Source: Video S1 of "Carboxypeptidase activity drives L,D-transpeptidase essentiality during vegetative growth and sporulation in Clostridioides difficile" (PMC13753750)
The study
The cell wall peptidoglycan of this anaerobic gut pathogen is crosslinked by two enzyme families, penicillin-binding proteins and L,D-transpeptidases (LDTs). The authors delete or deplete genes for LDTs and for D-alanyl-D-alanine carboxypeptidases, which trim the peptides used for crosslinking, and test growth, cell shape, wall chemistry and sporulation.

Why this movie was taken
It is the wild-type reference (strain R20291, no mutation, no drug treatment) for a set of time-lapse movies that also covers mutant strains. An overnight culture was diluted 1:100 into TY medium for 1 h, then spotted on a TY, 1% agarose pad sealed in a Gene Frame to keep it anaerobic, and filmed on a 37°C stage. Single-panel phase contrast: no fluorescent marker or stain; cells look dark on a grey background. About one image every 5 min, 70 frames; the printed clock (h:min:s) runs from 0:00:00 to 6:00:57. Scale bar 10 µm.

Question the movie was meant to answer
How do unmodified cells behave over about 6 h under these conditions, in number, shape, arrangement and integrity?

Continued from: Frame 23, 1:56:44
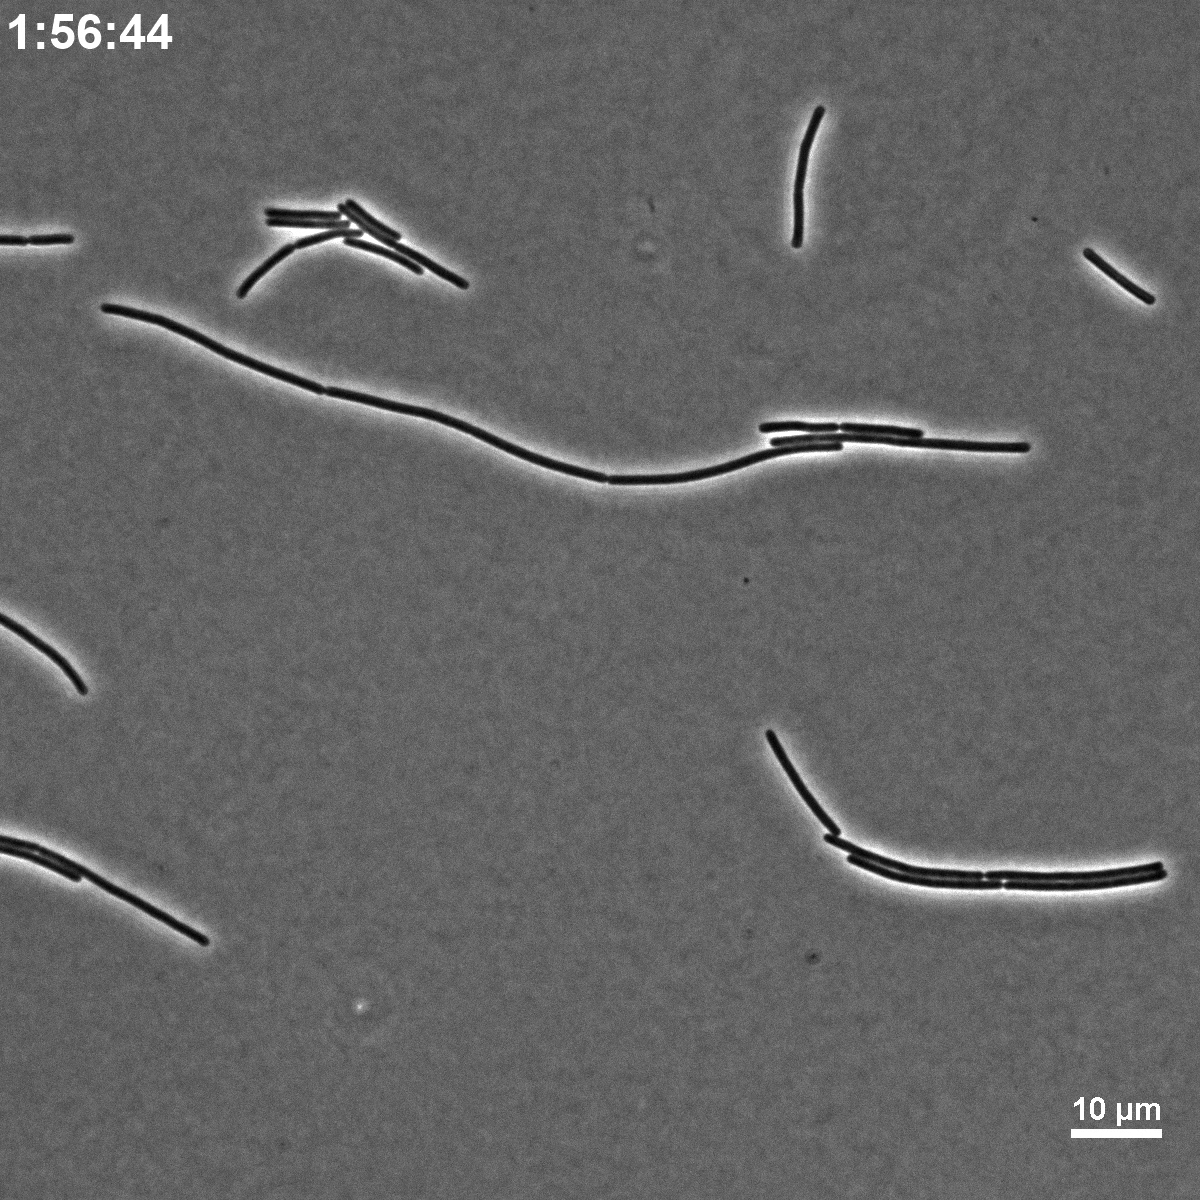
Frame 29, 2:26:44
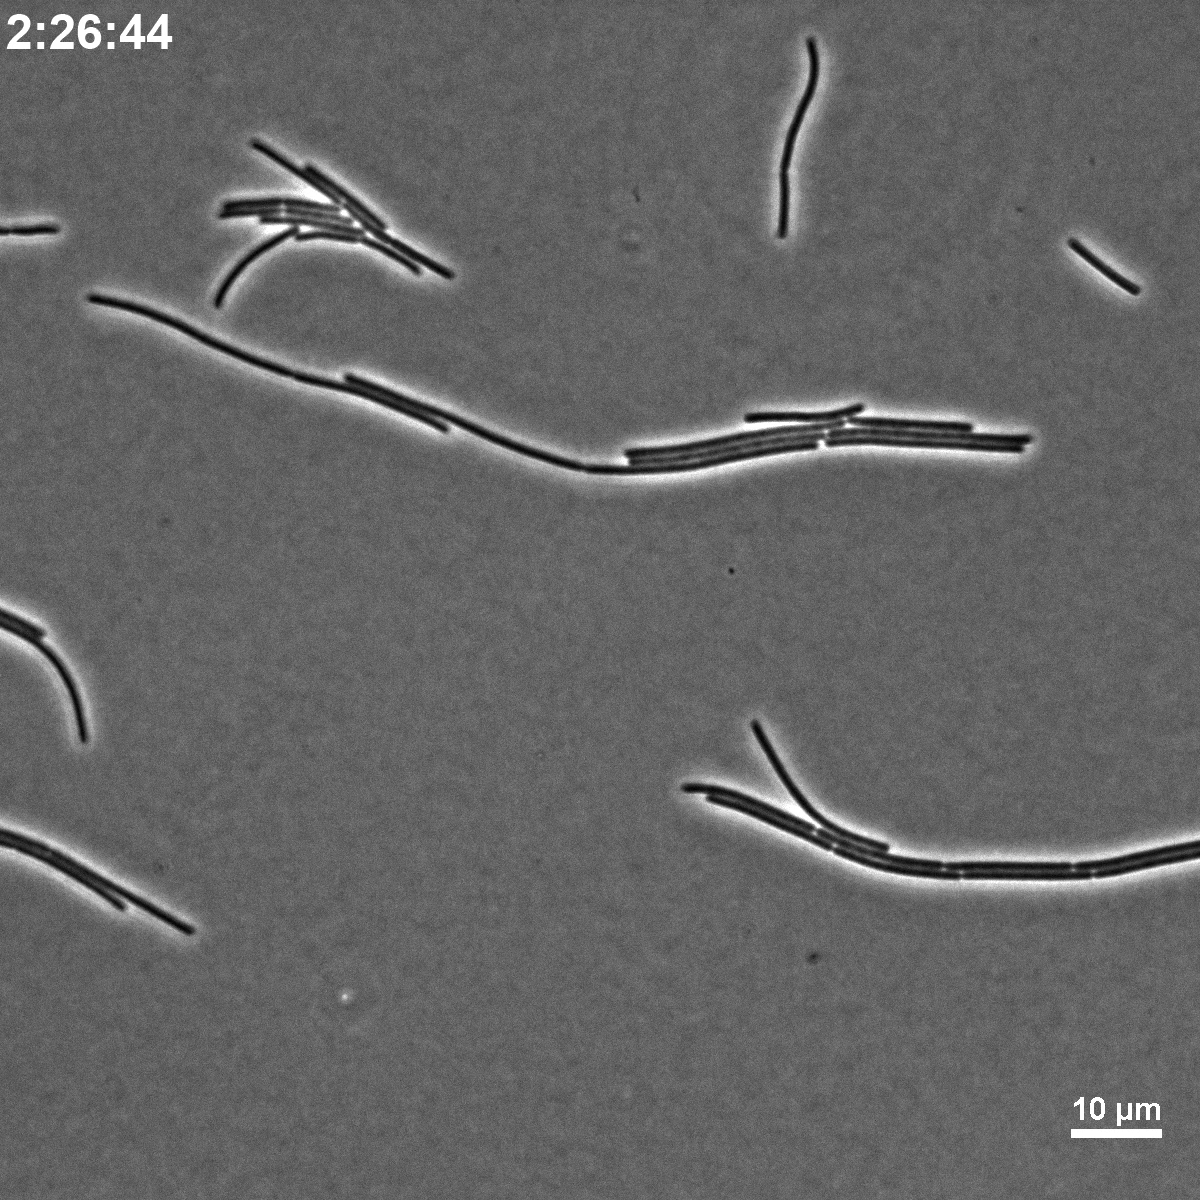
Growth continues without slowing, and links that had held the curved rod's chain together are now yielding one by one. One junction parts by about 2:11 and the next by 2:16; the freed ends slide along their sisters, so unbranched growth becomes side-by-side bundles. Meanwhile the middle segment lengthens from about 32 to 53 µm (doubling in roughly 40 minutes) and gains a new notch near mid-length: the next septum probably forms as the old one is being split.

In the lineage across the field, both parallel strands acquire new gaps at nearly matching positions, dividing them into cells of about 14–15 µm. Such near-synchrony fits sisters that share a recent division and grow at similar rates.

The short rod's daughters also part by 2:21. The upright rod has finally accelerated, gaining about 43%, which points to a long lag rather than lasting slow growth. It does so unevenly: the longer part beyond its notch goes from about 9.5 to 15 µm and the shorter only from 6 to 7 µm, so the notch, first nearer the middle, is left increasingly off-centre. The edge cell still adds almost nothing but remains phase-dark. Width stays even, with no visible lysis.

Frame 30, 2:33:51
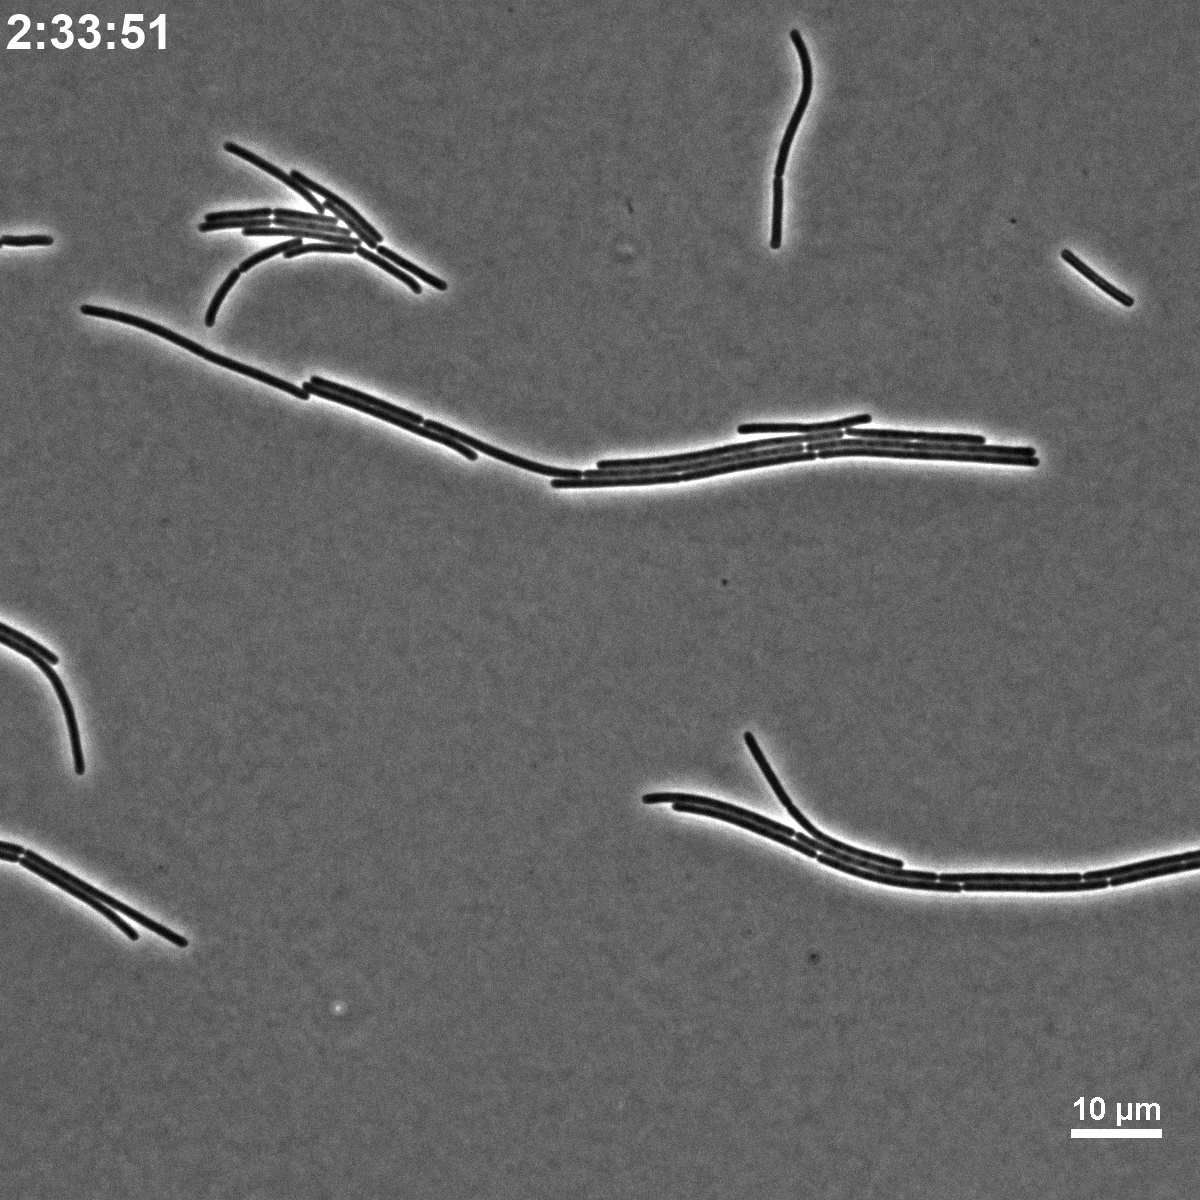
Septal splitting has become the busiest step in the curved rod's chain, where earlier crosswalls are now being cut. The middle segment parts at the notch seen in the last frame, and the freed ends already overlap by about 3 µm. Its halves total about 61 µm, up from 53, and each has a new gap or notch, giving units of roughly 13–18 µm. These marks appear so soon after the parent junction opens that their septa probably began earlier, in the still-linked chain. The outer segment also breaks into roughly 26 and 20 µm pieces with a sharp kink, where bending by growing neighbours probably helps hydrolases finish the cut.

The late-starting upright rod's notch is now a clear gap, leaving parts of about 17 and 8 µm. At 1:57 the same mark split it about 9.5 to 6 µm, so most of the imbalance comes from unequal growth on the two sides rather than from very asymmetric placement of the septum. The longer part may also hide an unseen septum.

The short rod's daughters each gain roughly 10%, while the edge cell gains almost nothing. Width stays even and no cell lyses.

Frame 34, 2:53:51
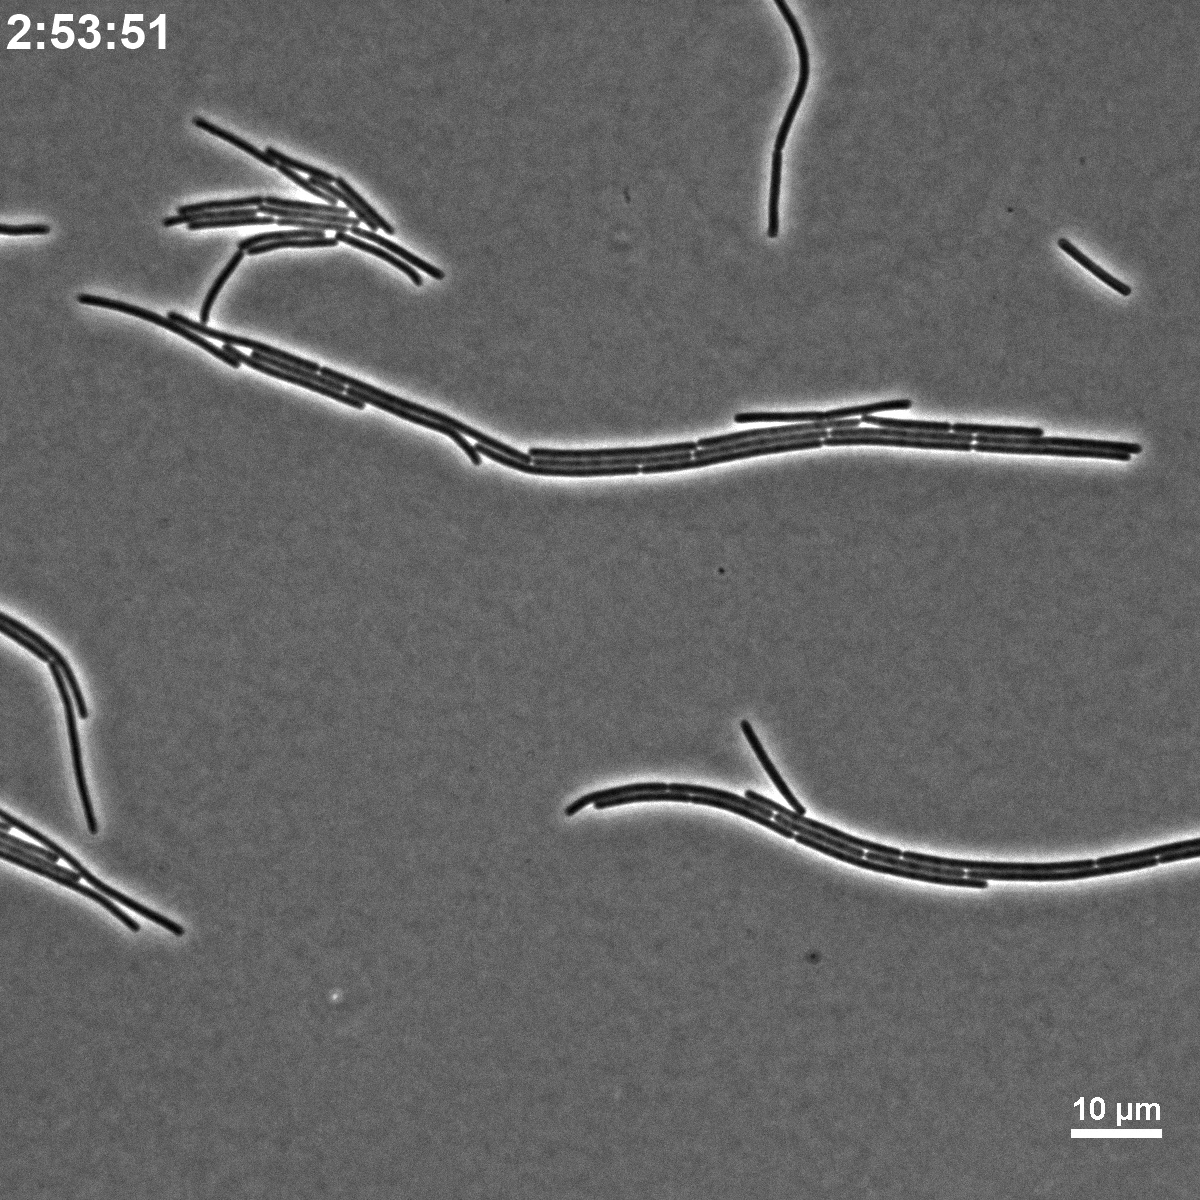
Division is keeping pace with growth, and cells are now separating in several chains at once. At the outgrown end of the curved rod's bundle, two neighbouring cells lengthen from about 25 to 34 µm (doubling in roughly 45 minutes). By 2:43 both acquire a gap near mid-length at matching positions, the near-synchrony seen earlier in the other lineage. Each gap probably marks a septum being split.

Across the field, the branching cell parts at its bend by about 2:48, and its partner's new pole slides past the freed base. Another junction opens near 2:43. The roughly 26 µm outer piece of the curved chain also separates, and its ends overlap. Splitting at a bend fits mechanical help for septal hydrolases, though straight junctions part too.

The short rod's daughters each gain about a third, and one has a new mid-length gap. The upright rod's shorter part gains only about 20%, without separating; the edge cell remains dormant-looking but phase-dark. Width stays even and no cell visibly lyses.

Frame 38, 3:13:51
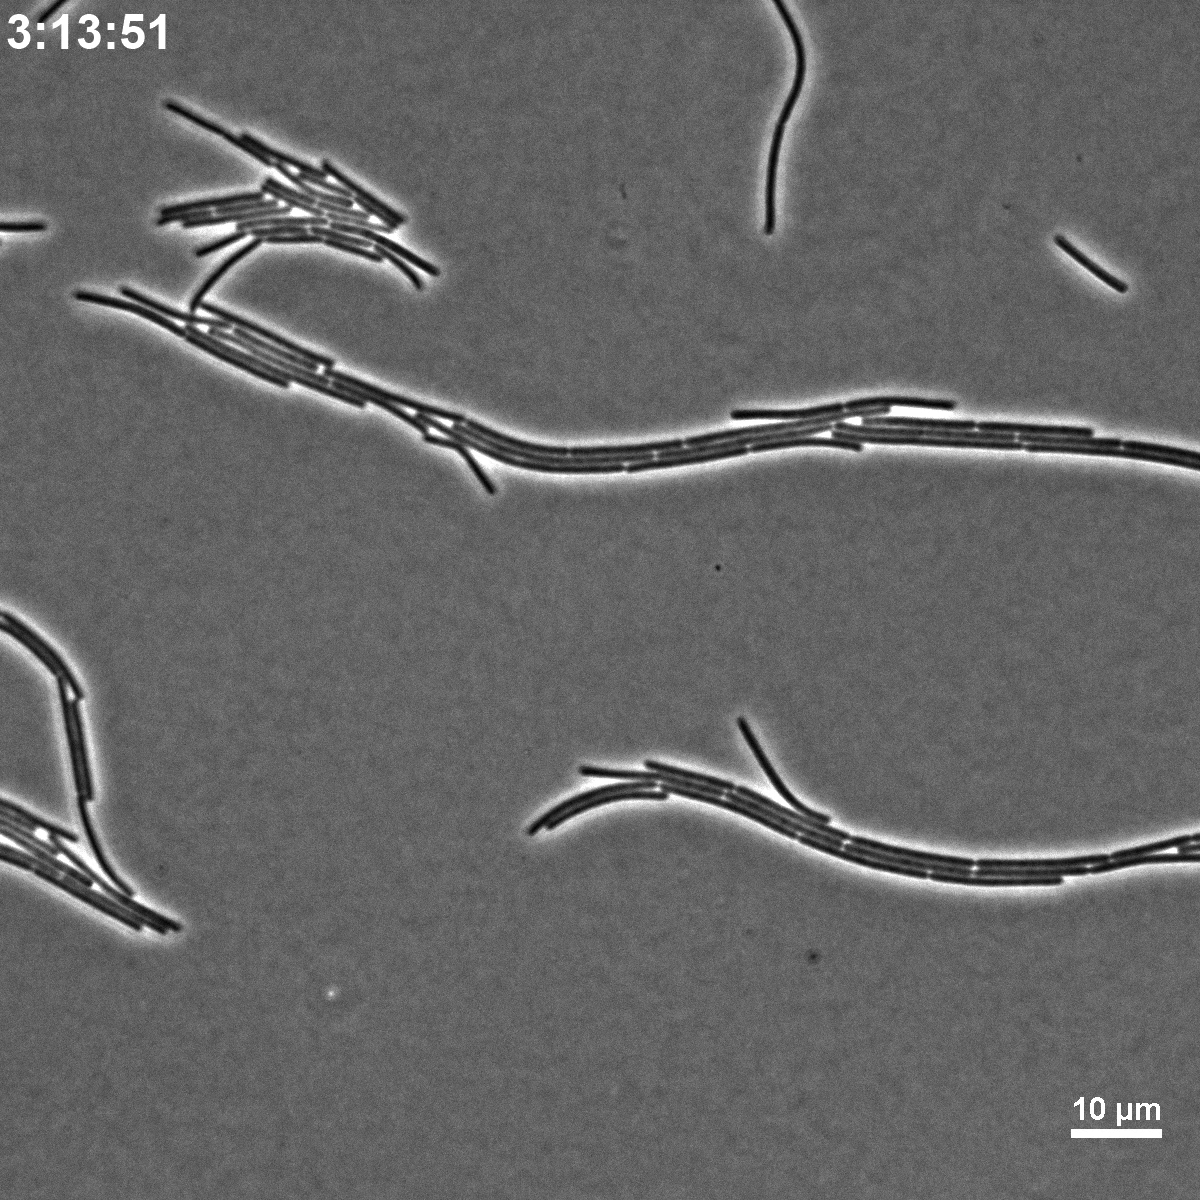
Septal splitting is now turning the long bundles into stacks of shorter, staggered cells. In the part of the curved rod's bundle nearest the compact pack, a junction opens around 3:03. The freed end lifts sideways, then slides along its sisters until about four cells lie abreast. Farther along, a protruding cell lengthens and its base ends in a sharp kink. Across the field, a junction near the chain's tip parts at about the same time and its ends splay. Growth probably compresses cells held by their neighbours, so a cut septum lets them slip or buckle outward.

Lineages are also starting to touch. The pole of one bent cell of the compact pack reaches the curved rod's bundle by about 2:59, and at the field border the strand that came in from outside meets the longest rod's bundle by 3:14.

The short rod's daughters each gain about 30%, and the compact pack also gains cells. The upright rod's shorter part lengthens from about 9 to 12 µm, faster than before, so it is not a stalled fragment. It remains joined, its notch now hard to see because the image is softer. The edge cell adds almost nothing, yet stays phase-dark with no bright spore. No cell visibly bulges or lyses.

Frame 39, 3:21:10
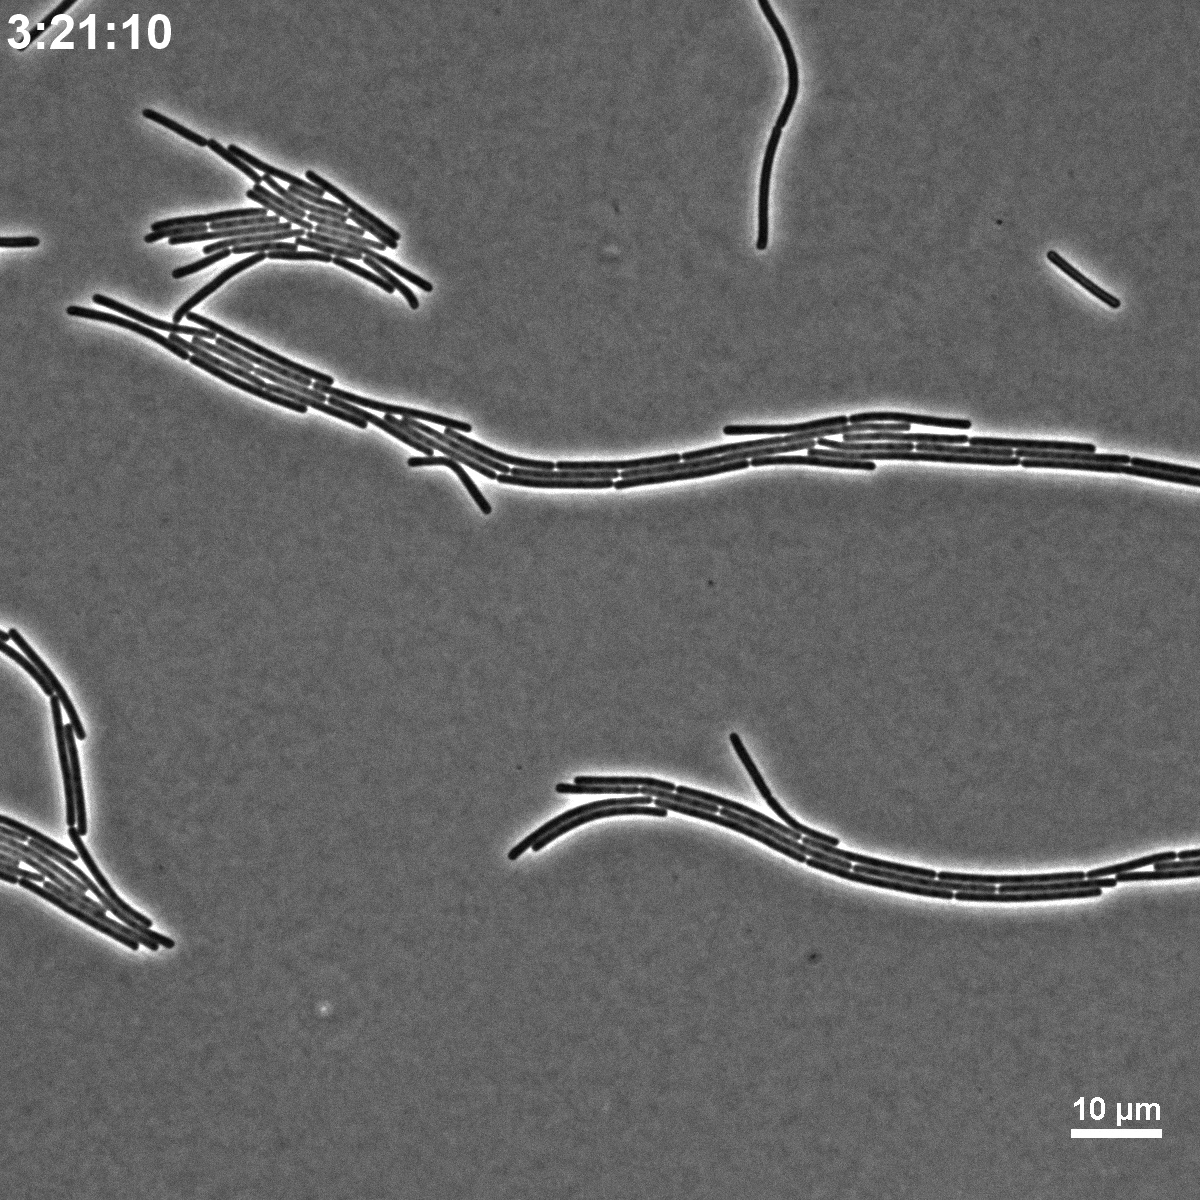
Elongation inside the bundles is now being converted into sliding, as sisters whose shared septa were already cut interleave. In the middle of the curved rod's bundle, opposing groups of cells push between one another, and their overlap grows from about 3 to 7 µm in seven minutes. Two cells beside it each lengthen from roughly 12 to 13 µm (doubling in about 50 minutes), while a neighbouring strand of about 21 µm gains a gap near mid-length, probably a septum being split.

Across the field, an outer strand's tip moves about 7 µm past its sisters. That exceeds one cell's growth, so it is probably pushed by the combined elongation of cells behind it. The branching cell's tip stays still while its base advances.

The upright rod's notch is clear again in sharper focus, and its shorter part gains nearly 10%. The edge cell remains almost unchanged. The pair's visible daughter, which had crept from about 4.0 to 4.8 µm by 2:27, now has its inner end outside the field, so its growth can no longer be judged. No cell visibly bulges or lyses.

